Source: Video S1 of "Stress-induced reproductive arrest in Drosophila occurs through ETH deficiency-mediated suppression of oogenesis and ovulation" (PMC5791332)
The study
The authors study how ecdysis triggering hormone (ETH), ecdysone and octopamine (OA) relate to egg production and ovulation in adult females, using dissected reproductive tracts, injections, genetic manipulation and heat or food stress.

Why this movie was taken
It belongs to a bath-application assay on excised ovaries, in which contractions are counted before and after a compound is added. Here the compound is 50 µM OA; the caption mentions a blue arrow, probably marking its addition. Single panel, ordinary stereomicroscope video, no fluorescent marker; the pale tissue includes the dissected ovaries. The caption gives no genotype; the methods for this assay describe Canton-S (wild-type) virgin females, ovaries in 180 µl fly saline, 20 µl of 10X compound added 2 min after recording began, and recording until 4 min. Playback is 10X speed. No clock or scale bar is visible in the first and last frames; whether the file covers the whole recording is not stated.

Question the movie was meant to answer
Does the movement of the dissected ovaries differ before and after OA is added, and if so, when and where?

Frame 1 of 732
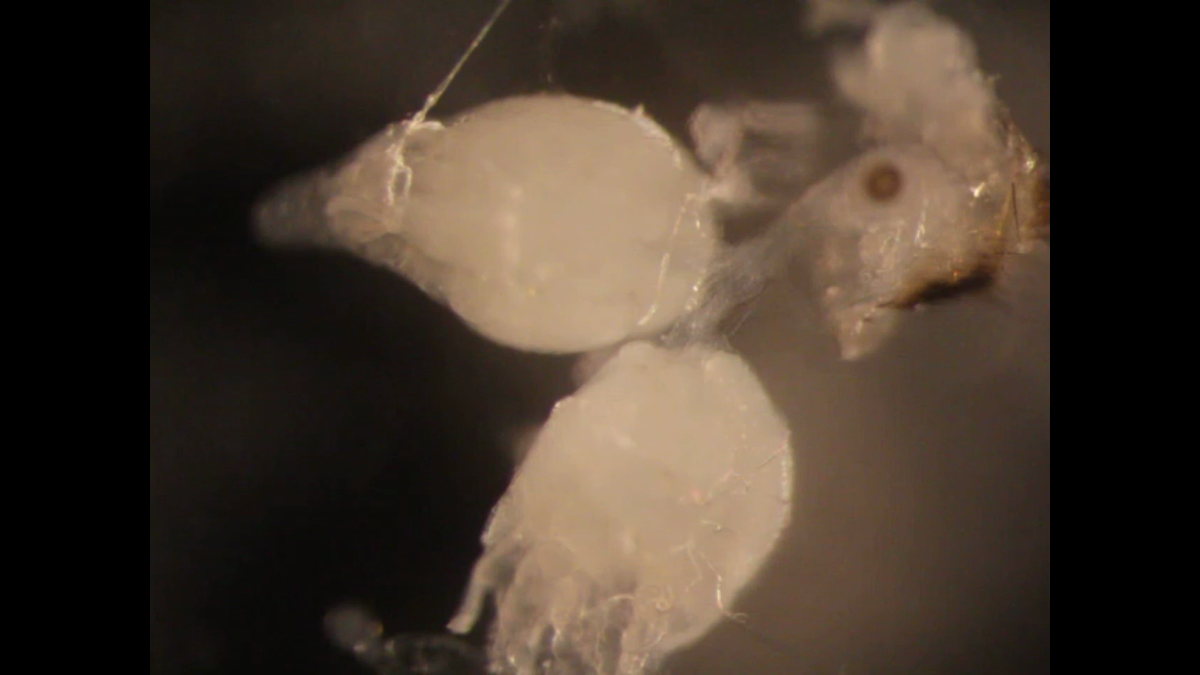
This is an excised female reproductive tract, with two ovaries feeding a shared outlet. Each ovary bundles many ovarioles, in which egg chambers mature from the narrow anterior tip toward the broad base. Both bases are opaque and swollen, as expected if yolk-rich late oocytes are packed there; virgins typically retain mature eggs. One ovary tapers to a closed tip, while the other's anterior ovarioles splay apart, perhaps because dissection opened its sheath. Bright branching threads over the surface are probably air-filled tracheae. The translucent oviducts converge between the ovaries and lead to the uterine region, where the dark round body is probably a spermathecal capsule, still attached to pigmented terminal cuticle. No egg is evident in the oviduct.

A net-like muscular peritoneal sheath wraps each ovary, and a thinner muscle sheath wraps each ovariole. In other work, octopamine from neurons innervating the tract strengthens ovarian contractions, relaxes the oviduct and acts on follicle cells to promote follicle rupture. Bath application bypasses neuronal release, testing whether the isolated tissue itself responds.

No addition mark is visible, so this is probably the pre-octopamine baseline. One still cannot show whether the muscle is quiet or contracting spontaneously; these outlines are the reference for later movement.

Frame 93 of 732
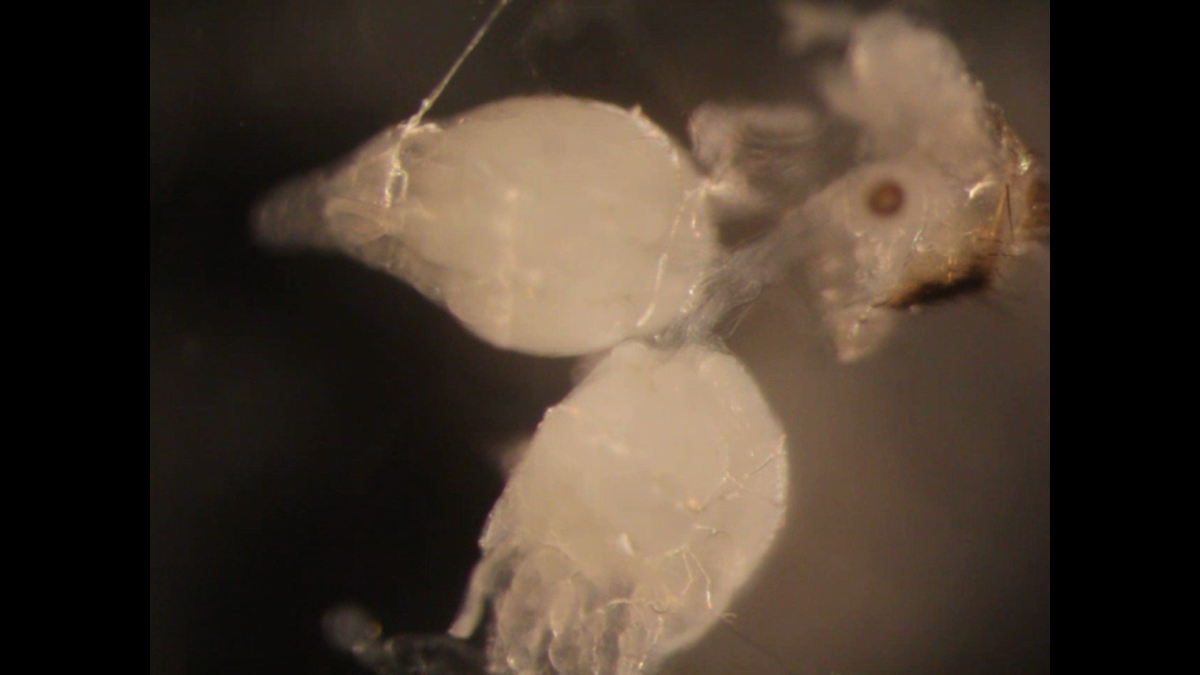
The ovaries show no clear cycle of contraction and recovery over this interval, so the muscle looks quiet or only weakly active, as expected for a pre-octopamine baseline. Both keep their swollen contours, and no egg enters the oviduct. Brief twitches could still fall between the moments compared here.

What does change is slow and one-way. The ovary with splayed ovarioles shifts slightly, and its surface tracheae move with it, suggesting that it rolls. At the outlet, the spermathecal capsule creeps toward the nearby dark cuticle, which hardly moves, while the pale tissue beside it slides toward the ovaries. Gradual settling of the freshly dissected tract in saline probably explains this, though slow tone changes in the uterine muscle could contribute.

The dark capsule now sits within a clearer translucent rim, probably its layer of secretory cells, which strengthens its identification as a spermatheca.

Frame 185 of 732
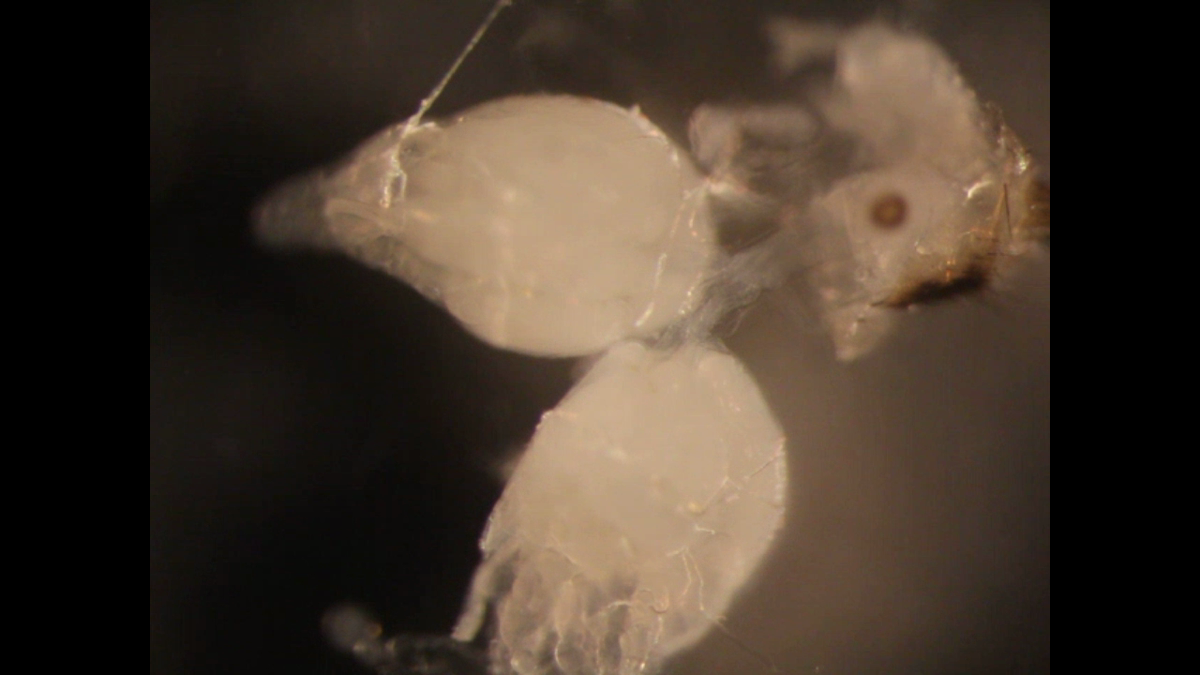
The ovaries remain in the quiet state seen earlier: neither shows a clear squeeze and recovery, and the tapered ovary keeps almost the same outline from tip to base. The splayed ovary makes one barely visible nudge, well under 1% of its visible length, and returns within a few seconds; this could be a weak spontaneous twitch, but it is close to the limit of what the movie can show. Otherwise its small tracheal shifts fit slight continued rolling. No egg has moved into the visible oviduct, and no addition mark has appeared, so this still reads as probable baseline.

The outlet keeps relaxing into place. The spermatheca drifts further toward the almost stationary terminal cuticle, and its steps become smaller through the interval. A slowing, mostly one-way drift points to passive settling or elastic recoil after dissection more than to rhythmic uterine contraction, though a slow change in muscle tone could look similar. The translucent rim around the capsule is now less distinct as it softens in focus, so the secretory-cell interpretation remains tentative.

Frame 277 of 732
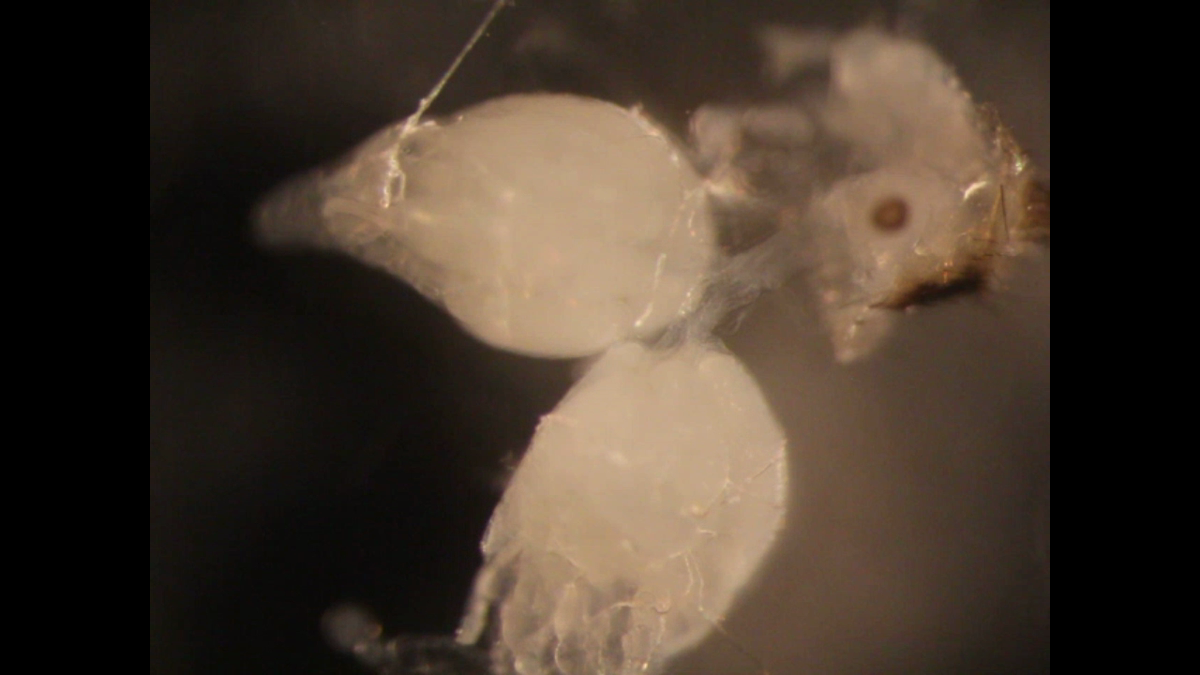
The tract has almost come to rest, and its ovarian muscle still shows no strong contraction. Both ovaries hold their outlines from the swollen bases to the anterior ovarioles, and the surface tracheae keep their spacing, so neither the peritoneal sheath nor the ovariole sheaths appear to be shortening in a coordinated way. No egg appears in the oviduct.

The stillness is not absolute. Late in this interval the splayed ovary and then the spermatheca shift together by well under 1% of the ovary's visible length, and return within about 3 to 6 seconds if the file spans the full 4 minutes. In other work, spermathecae on isolated tracts contract on their own for 5–6 seconds at a time and tug on the ovary and oviduct (PMC1526757), so a weak spontaneous movement of this kind is plausible. Apart from that, the spermatheca barely drifts, which supports passive settling for the earlier slide.

No addition mark has appeared. If the file covers the full 4 minutes evenly, octopamine would arrive near the midpoint, so this is probably still baseline. Its near-stillness makes it a useful reference for any larger, repeated shape change.

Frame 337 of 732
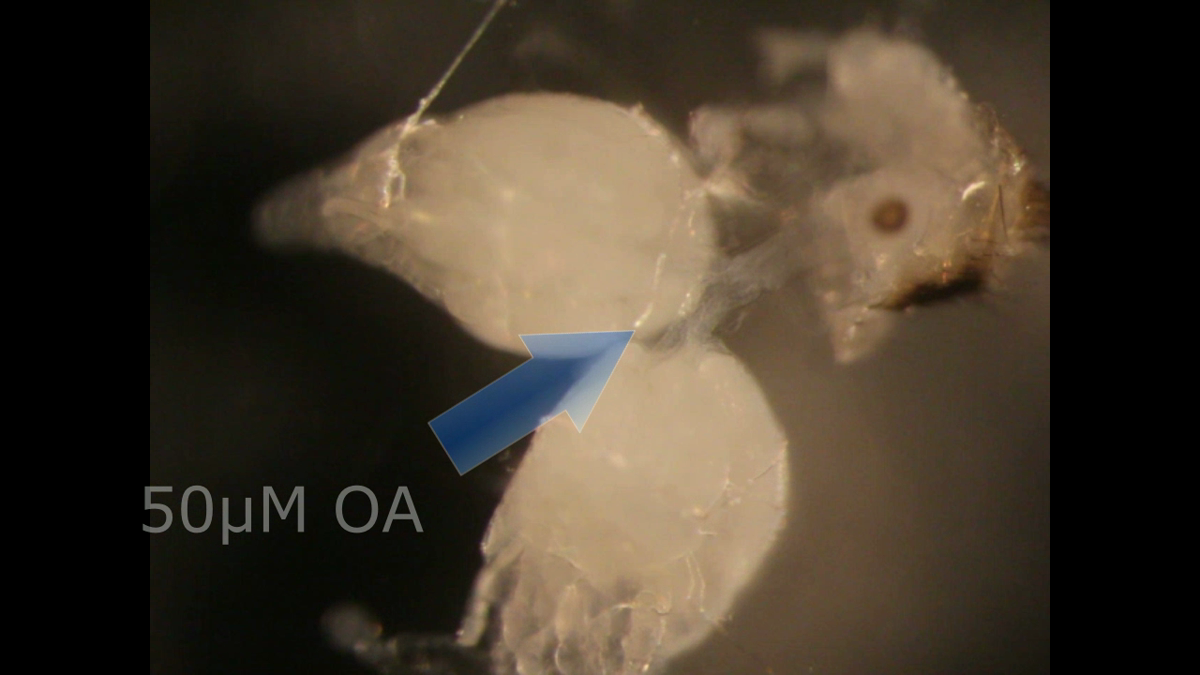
The ovaries are still at rest as the 50 µM octopamine label and arrow appear, near the middle of the file as the protocol predicts. Both keep their swollen contours, the exposed ovarioles and surface tracheae hold their spacing, and the spermatheca has stopped drifting. The muscle therefore enters the treatment period from a quiet baseline, with no visible squeeze and recovery and no egg in the oviduct.

The label does not prove that the drug has reached the tissue. The tract shows no jolt from added fluid, so mixing may be about to happen or may have been gentle. Octopamine must then diffuse through the sheaths and act on G-protein-coupled receptors. In other work, these receptors raise calcium or cAMP in reproductive-tract cells, which takes seconds or longer. The lack of an immediate response is therefore not evidence against an effect. The slight overall darkening arrives with the label and is not a tissue change.

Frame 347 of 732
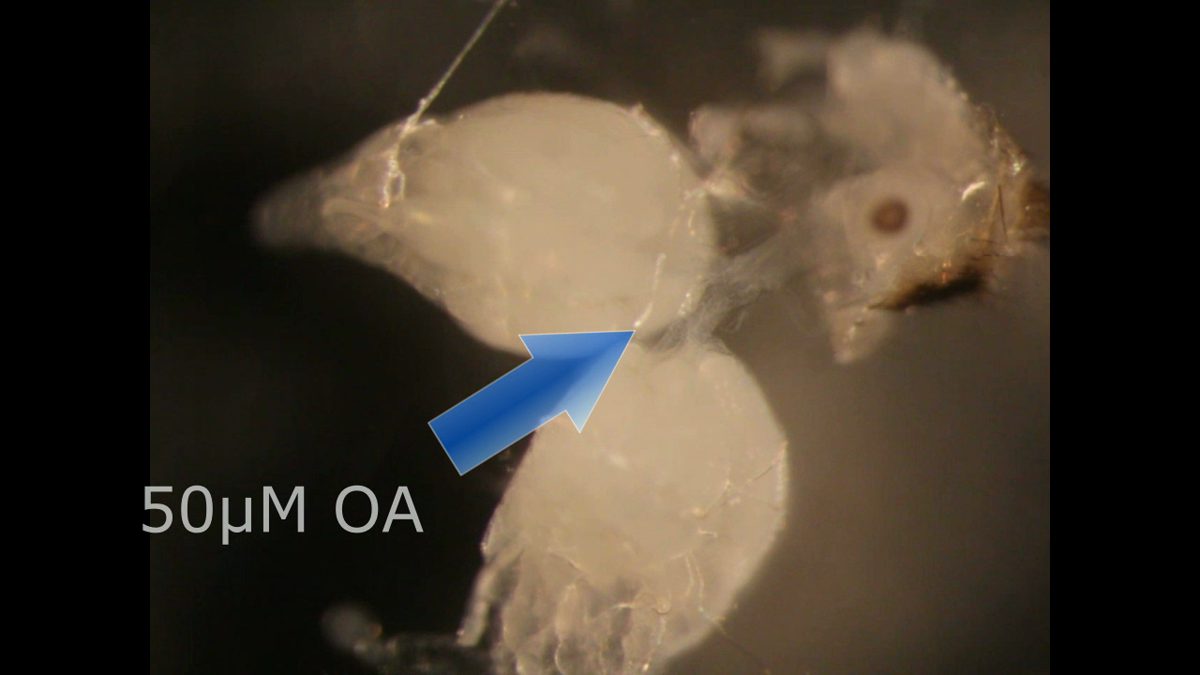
The ovarian muscle is still at rest, with no visible response to octopamine yet. Both ovaries keep their swollen contours, the splayed ovarioles and surface tracheae show no coordinated shortening and recovery, and the spermatheca stays in place beside the terminal cuticle. No egg appears in the oviduct. The only clear change is the label and arrow becoming more opaque.

If the file spans the full 4 minutes evenly, this interval lasts only about 3 seconds. That is probably too short to judge the drug: octopamine must mix through the saline, cross the muscular sheaths and trigger receptor signalling before muscle fibres change their activity. The tissue still shows no jolt from added fluid, so the label's timing gives only an approximate moment of exposure. The stillness therefore extends the quiet reference and sets a lower limit on any response delay, counted from the label, without arguing against an effect.

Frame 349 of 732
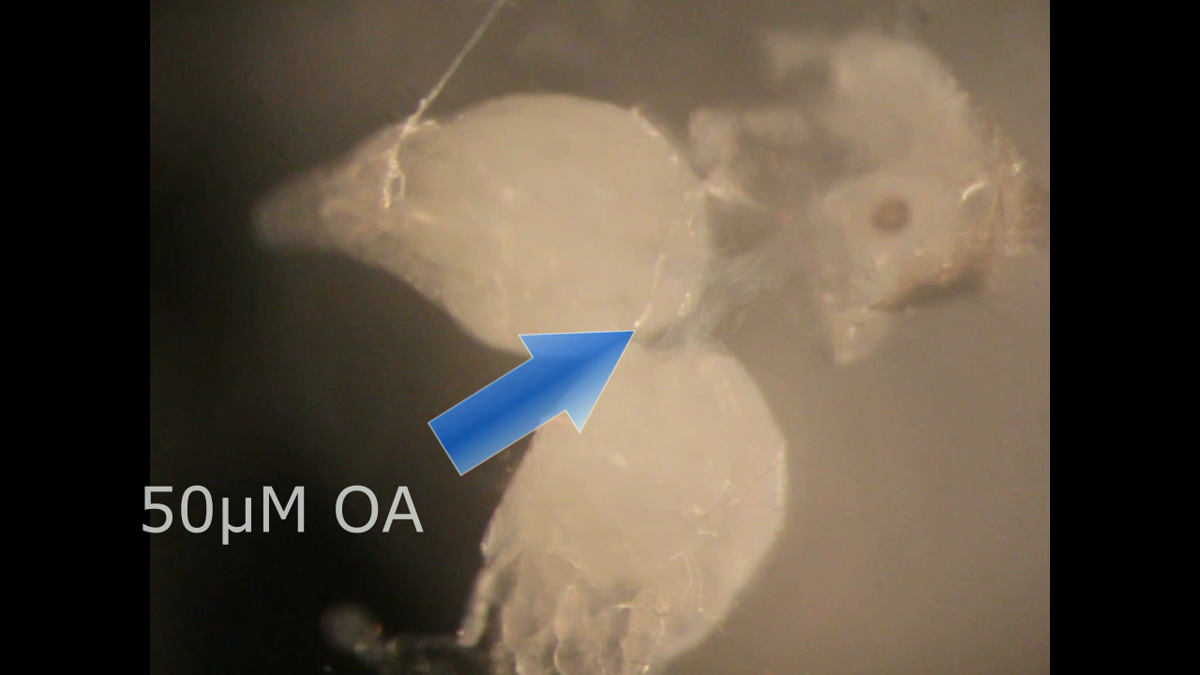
The ovaries are still not contracting while something, probably the pipette, approaches the bath. Within well under a second, if the file spans the full 4 minutes, a pale veil spreads over the outlet side of the preparation and washes out the spermathecal capsule, terminal cuticle and oviducts together. Stray light from a nearby pipette or a disturbed saline surface would do this; pigment loss or muscle activity would not dim unrelated tissues and empty saline alike.

Beneath the veil, the base of the splayed ovary keeps its contour and its tracheae keep their spacing, while the tapered ovary and the spermatheca hold position and stay in focus. Neither sheath has visibly shortened, and no egg is seen in the oviduct, though that region is now harder to read.

Because the tissue neither blurs nor shifts, nothing here shows that fluid has entered. The veil is therefore a sign that addition is being prepared or made, not a firm exposure time.

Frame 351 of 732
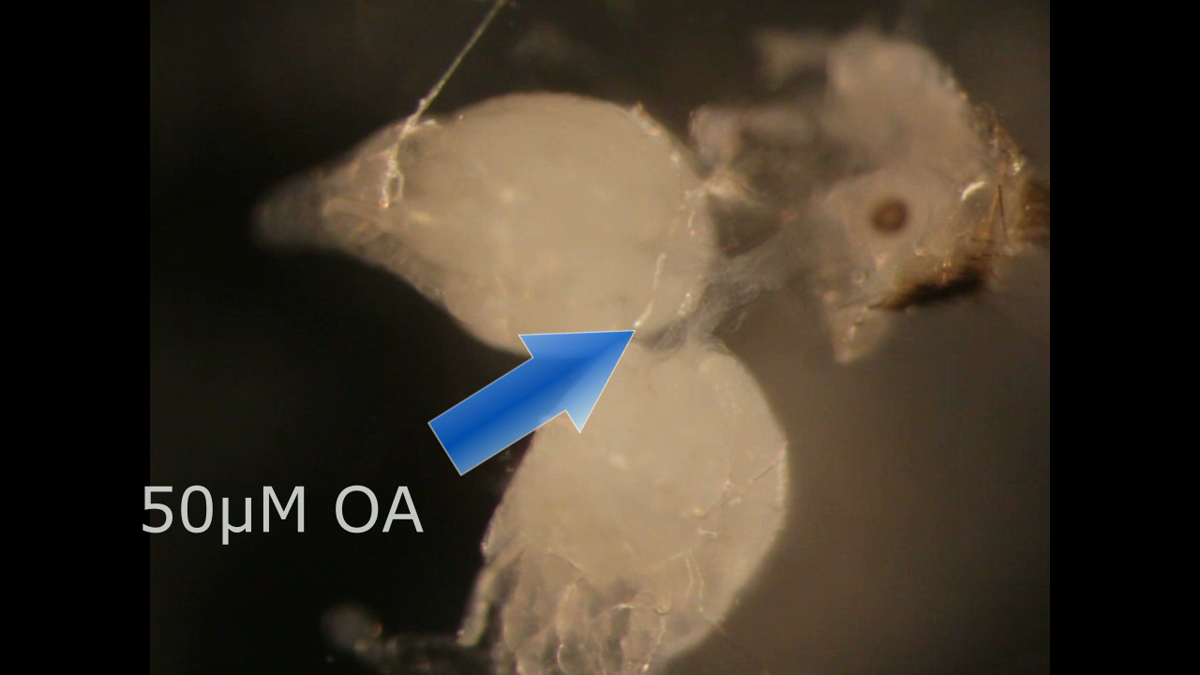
The ovaries are still at rest just after the veil passes. As it largely clears, the splayed ovary shows the same basal curve and tracheal spacing as before, and the tapered ovary keeps its outline, so neither sheath has visibly shortened. The spermathecal capsule and terminal cuticle regain their dark pigment without changing place, and no egg is evident in the oviduct.

This rapid recovery supports the reading of stray light or a disturbed saline surface, probably from the pipette, and rules out pigment loss. The tract was not pushed and did not go out of focus, so there is no sign yet that fluid was added. If the file spans the full 4 minutes, less than a second has passed. Even if some octopamine had been released, it would still have to mix, cross the sheaths and activate receptor signalling, so this stillness says little about whether the muscle will respond.

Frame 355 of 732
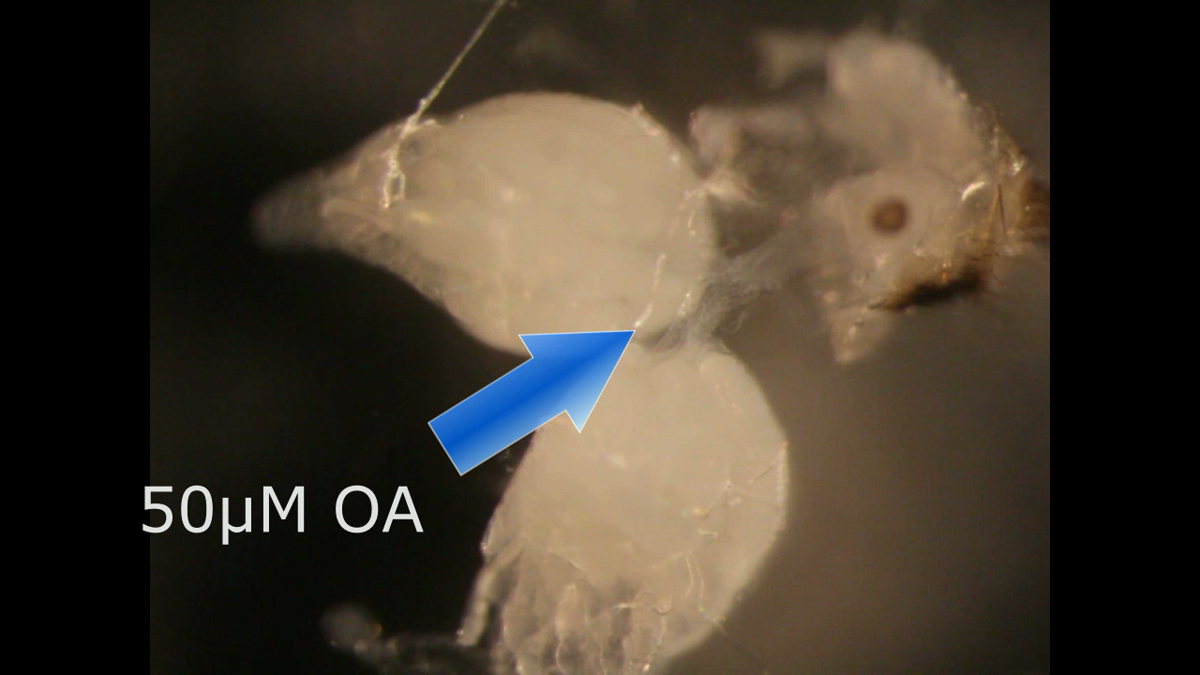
The ovaries remain quiet, and neither the tract nor its outlet responds visibly over this interval, which lasts only a little over a second if the file spans the full 4 minutes. Both ovaries keep their basal curves, the splayed ovarioles and surface tracheae keep their spacing, and the spermatheca stays beside the terminal cuticle. No egg is evident in the oviduct. The label and arrow simply finish becoming opaque, and lighting over the outlet side still varies slightly.

Because the tissue has not been displaced, there is also no sign of a strong fluid current. If octopamine was released during the veil, it is probably still mixing and diffusing through the sheaths, or receptor signalling has begun without yet changing muscle tension; the movie cannot separate these. The stillness slightly extends the minimum delay before any visible contraction, but remains too brief to count against a response.

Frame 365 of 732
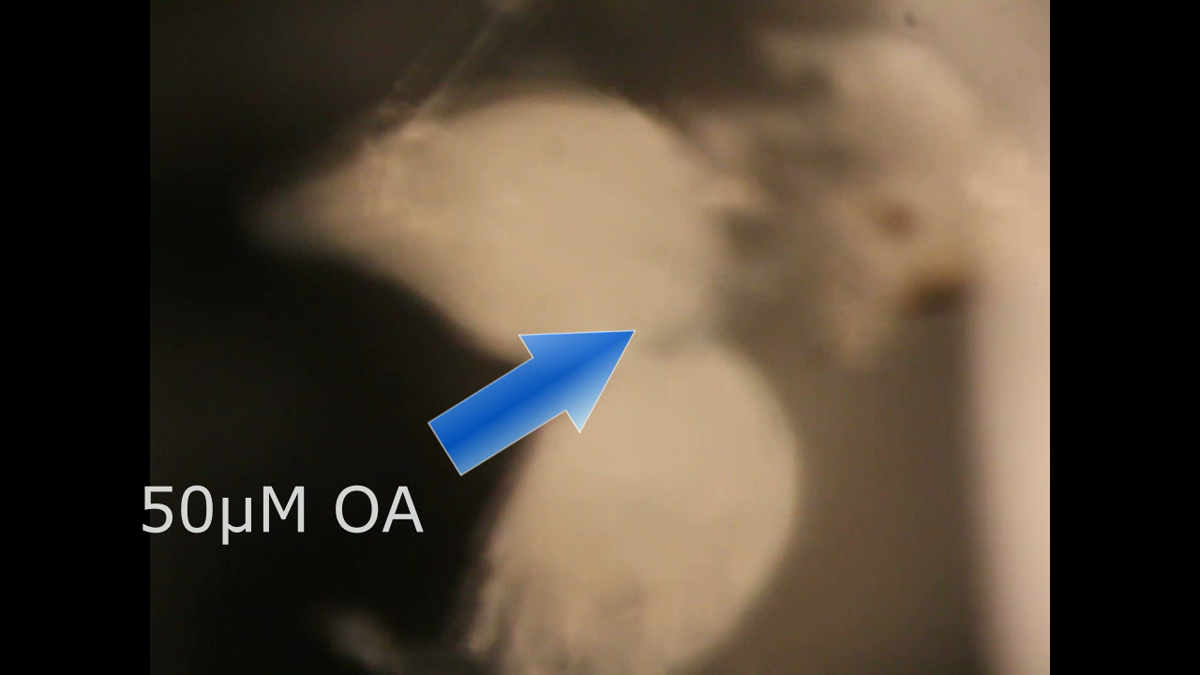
The ovaries stay quiet until octopamine is probably delivered, at the very end of this interval. Up to then both keep their basal curves, tracheal spacing and ovariole outlines. Then, in well under a second if the file spans the full 4 minutes, a pale, straight-edged object, probably the pipette, enters beside the outlet and the whole tract blurs. Adding 20 µl to 180 µl of saline would raise and curve the fluid surface, defocusing every tissue at once, as seen here. The splayed ovary's slightly wider outline is therefore probably optical, not relaxation of its sheath, and brief twitches cannot be judged.

This is a better exposure mark than the earlier veil, which fits the pipette approaching. Any response delay should be counted from here, about 2 minutes into the recording, with time for mixing, diffusion through the sheaths and receptor signalling. The first movements may be fluid flow or resettling; repeated squeezing and recovery would indicate muscle.

